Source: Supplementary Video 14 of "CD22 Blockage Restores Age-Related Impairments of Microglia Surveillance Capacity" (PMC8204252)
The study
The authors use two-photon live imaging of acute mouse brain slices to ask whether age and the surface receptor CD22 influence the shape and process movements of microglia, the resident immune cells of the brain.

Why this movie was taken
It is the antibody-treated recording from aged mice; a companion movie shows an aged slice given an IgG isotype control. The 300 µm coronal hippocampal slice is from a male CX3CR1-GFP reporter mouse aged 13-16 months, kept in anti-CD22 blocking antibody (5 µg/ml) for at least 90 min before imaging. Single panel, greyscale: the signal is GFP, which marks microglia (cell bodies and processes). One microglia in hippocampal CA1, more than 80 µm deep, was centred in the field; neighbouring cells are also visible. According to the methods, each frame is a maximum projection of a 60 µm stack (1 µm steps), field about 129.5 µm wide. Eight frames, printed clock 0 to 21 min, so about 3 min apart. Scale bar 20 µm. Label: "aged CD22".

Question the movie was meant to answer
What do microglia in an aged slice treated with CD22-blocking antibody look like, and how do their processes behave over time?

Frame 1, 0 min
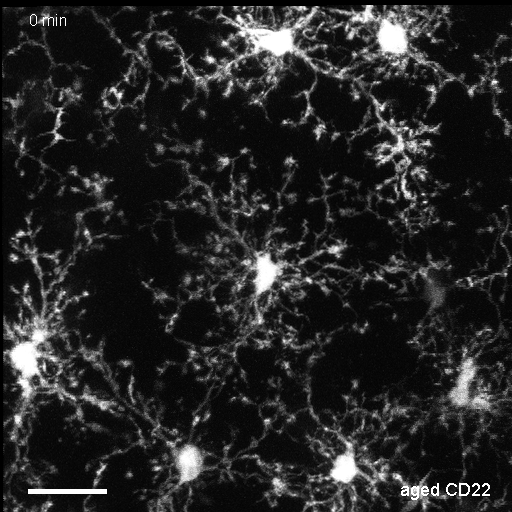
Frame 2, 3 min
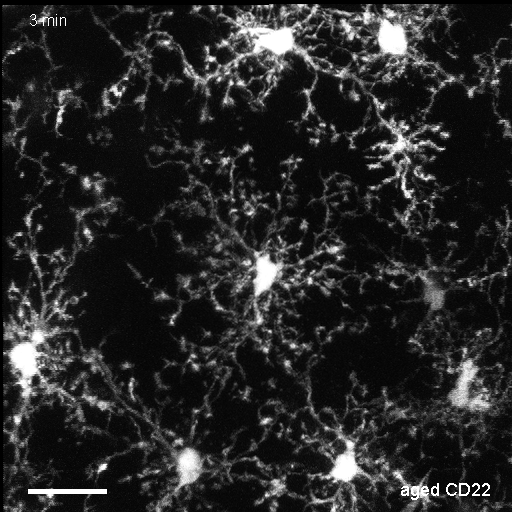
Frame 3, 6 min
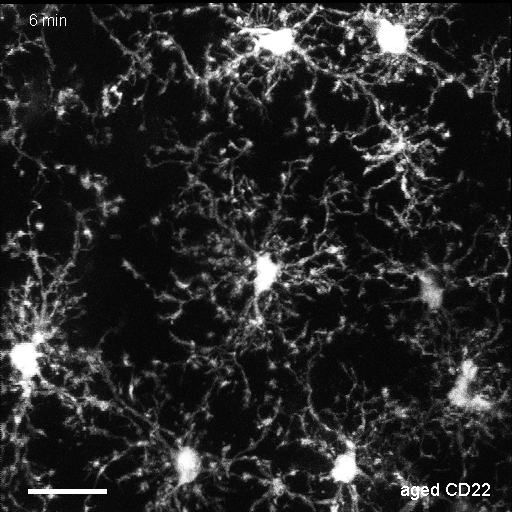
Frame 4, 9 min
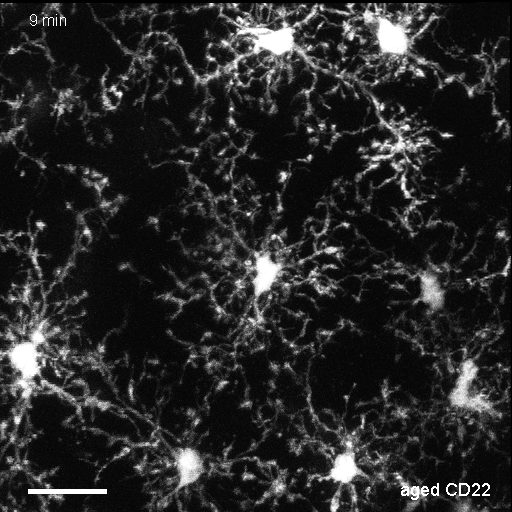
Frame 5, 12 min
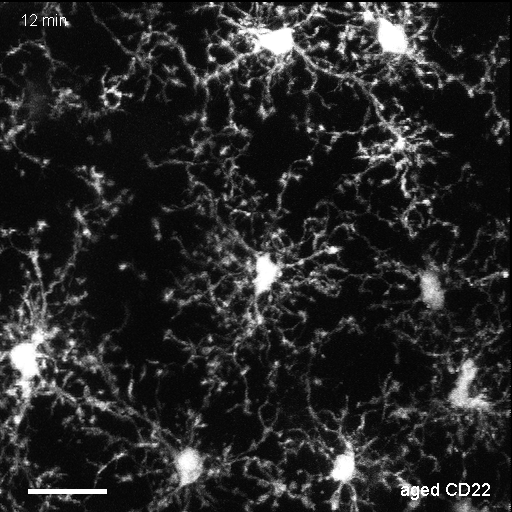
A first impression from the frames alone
A distal hub stays put for 21 min and carries fingers with very different lifetimes, including one stout finger that persists while its neighbours turn over. Seen: the branch point keeps its place and stays among the brightest spots outside the cell bodies, while fingers around it lengthen, clump, fade or become knobs independently. The thick finger pointing down toward the central cell is recognisable in all eight frames with nearly the same reach, although its link to the hub thins at 18 min. Established: microglial surveillance depends on actin remodelling. Inference: one hub may hold both stabilised and exploratory fingers. The stable one may be anchored to a target such as a synapse, deposit or vessel wall, or may contain microtubules. This differs from treating the whole tuft as one turnover zone.

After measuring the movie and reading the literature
Steady microglial branch stub amid restless side twigs
On one branch of one brain immune cell, the branch point and one thick stub held their place for 21 minutes while about half of the traced pieces around them were lost, which fits the known picture of stable branches carrying short-lived twigs.

The deciding test cannot be run here: without the z-stack, nobody can say whether the stout finger is a terminal protrusion, a passing branch or an overlap. What follows concerns one tuft and one finger in one movie.

Microglia survey the brain by growing and withdrawing fine twigs from thicker branches. The first reader picked out a distal branch point and one finger that stays while its neighbours change. That is what the pixels show. No frames are repeated and drift is under a pixel. The hub stays within about half a micrometre, and the finger's tip likewise, in 8 of 8 frames. Its link to the hub dims at 18 min and recovers. At 21 min 92% of the finger's ridge pixels remain against 63% in the rest of the tuft. But the finger is not the lone survivor: 6 of 11 tuft segments last throughout, trunk and hub pieces included, whichever of three thresholds is used; traced backwards, 5 of 13 do.

Is this special? Mostly not. In the whole field 58 of 117 segments last all eight frames, and the four control movies, adult and aged, with and without CD22 antibody, all mix lasting and transient segments. Across them 13 of 24 bright long segments persist. The measure responds as it should: in the cytochalasin movie overall survival rises from 35 of 72 before to 53-58 of 75-80 late.

Several results point the other way. In this movie the finger is the only one of four bright long segments to last when traced forward, and one of two of seven traced backward, so it is steadier than its nearest peers. Its projected links to the hub and to structure beyond its tip are mostly no stronger than random paths, so a continuous backbone is inferred. The cytochalasin control shows no clear trend for bright segments alone. And 11-13 tuft segments are too few to distinguish one lifetime distribution from two.

I read the finger as a thick, stable piece of branch among labile twigs, about 80% likely. Anchoring to a synapse, deposit or vessel, and microtubule content, are untested in a single GFP channel. One movie per condition cannot test a CD22 effect.

The paper shows this field in Figure 4F but does not discuss the tuft, and measures whole cropped cells. Supplementary Figure 3A shows stable branches with changing twigs in overlay. The nearest text I opened is a review that describes actin filopodia against thicker, microtubule-containing processes as a stable backbone. What is left is one measured example of a known arrangement.

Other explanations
1. Projection or overlap of an oblique branch or another cell's branch in a 60 µm maximum projection. For: base dims at 18 min, links no brighter than chance paths. Against: constant position and shape over 8 frames. About 30% (compatible with the main account, since an overlapping branch would also be a stable branch).

2. A selectively stabilised finger anchored to a synapse, deposit or vessel. For: it outlasts 3 of 3 other bright long segments traced forward in this field. Against: no target is labelled, and 13 of 24 such segments in control movies persist too. About 8%, untested.

3. Microtubules in the finger. Expected for thick processes according to a review, not measured. A mechanism for the main account rather than an alternative.

4. CD22-antibody effect. Segment survival 58/117 here; 36/80 aged IgG, 39/93 aged, 59/109 adult CD22, 41/84 adult. No sign of an effect, but one movie per condition cannot test it. About 3%.

5. Drift or repeated frames: excluded. Saturation affects the hub's brightness, not the finger's position.

6. Single random lifetime distribution (the reader's refutation). Not excluded: with 11-13 tuft segments and 8 frames, the tuft cannot separate one distribution from two. The field-wide loss rate falls with time (0.10-0.16 early, 0.05-0.08 late), which hints at a mixture but is weak.

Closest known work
Nearest: PMC13137944 (opened by passages), a review stating that homeostatic microglia have thin actin-rich filopodia and thicker processes with actin and microtubules that form a stable structural backbone. Same: the stable/labile division proposed here. Differs: no lifetimes at a single distal hub, no CD22.

PMC7982483 (opened by passages): review separating large-process from filopodial motility, citing Bernier et al. for tiny protrusions near the tip of a large process. Differs: speeds, not persistence.

PMC9946443 (opened by passages): CA1 in vivo, gained, lost and stable fine processes over 5 min, turnover 60-70%. Differs: no following of individual fingers.

PMC5783715 (opened, searched words not found). Bernier 2019 and Nimmerjahn 2005 were not opened.

Left as new: only one worked example, in one aged CD22-antibody slice, with numbers for one finger.

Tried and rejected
Drift, repeated frames, bleaching: rejected.

Rotation null: strongly exceeded, but any fixed branch would do so; not evidence of a special finger.

Path continuity through hub, finger and beyond: failed against random paths. The random endpoints were chosen bright, which makes that control strict.

Threshold and direction check: the finger's survival is robust; field-wide survival at thresholds 0.4-0.6 is 60, 58, 53 of 117.

Brightness predicting survival: holds by pixel in this movie (0.51 to 0.75) and in V9, V10, V12, V13 to differing degrees, but not under cytochalasin B (0.73 in the dimmest class, 0.70 in the brightest). By segment in this movie it is weak: 7 of 12 bright versus 58 of 117 overall. An earlier draft said the gradient was less steep in all controls; that was wrong, since V9 (0.47 to 0.75) is steeper.

Finger CV (0.11): a quarter of equally bright off-soma pixels are as steady or steadier, so it is in the steadier quarter, not extreme.

Look-alike tufts in V9 and V12: probable cell bodies, set aside.

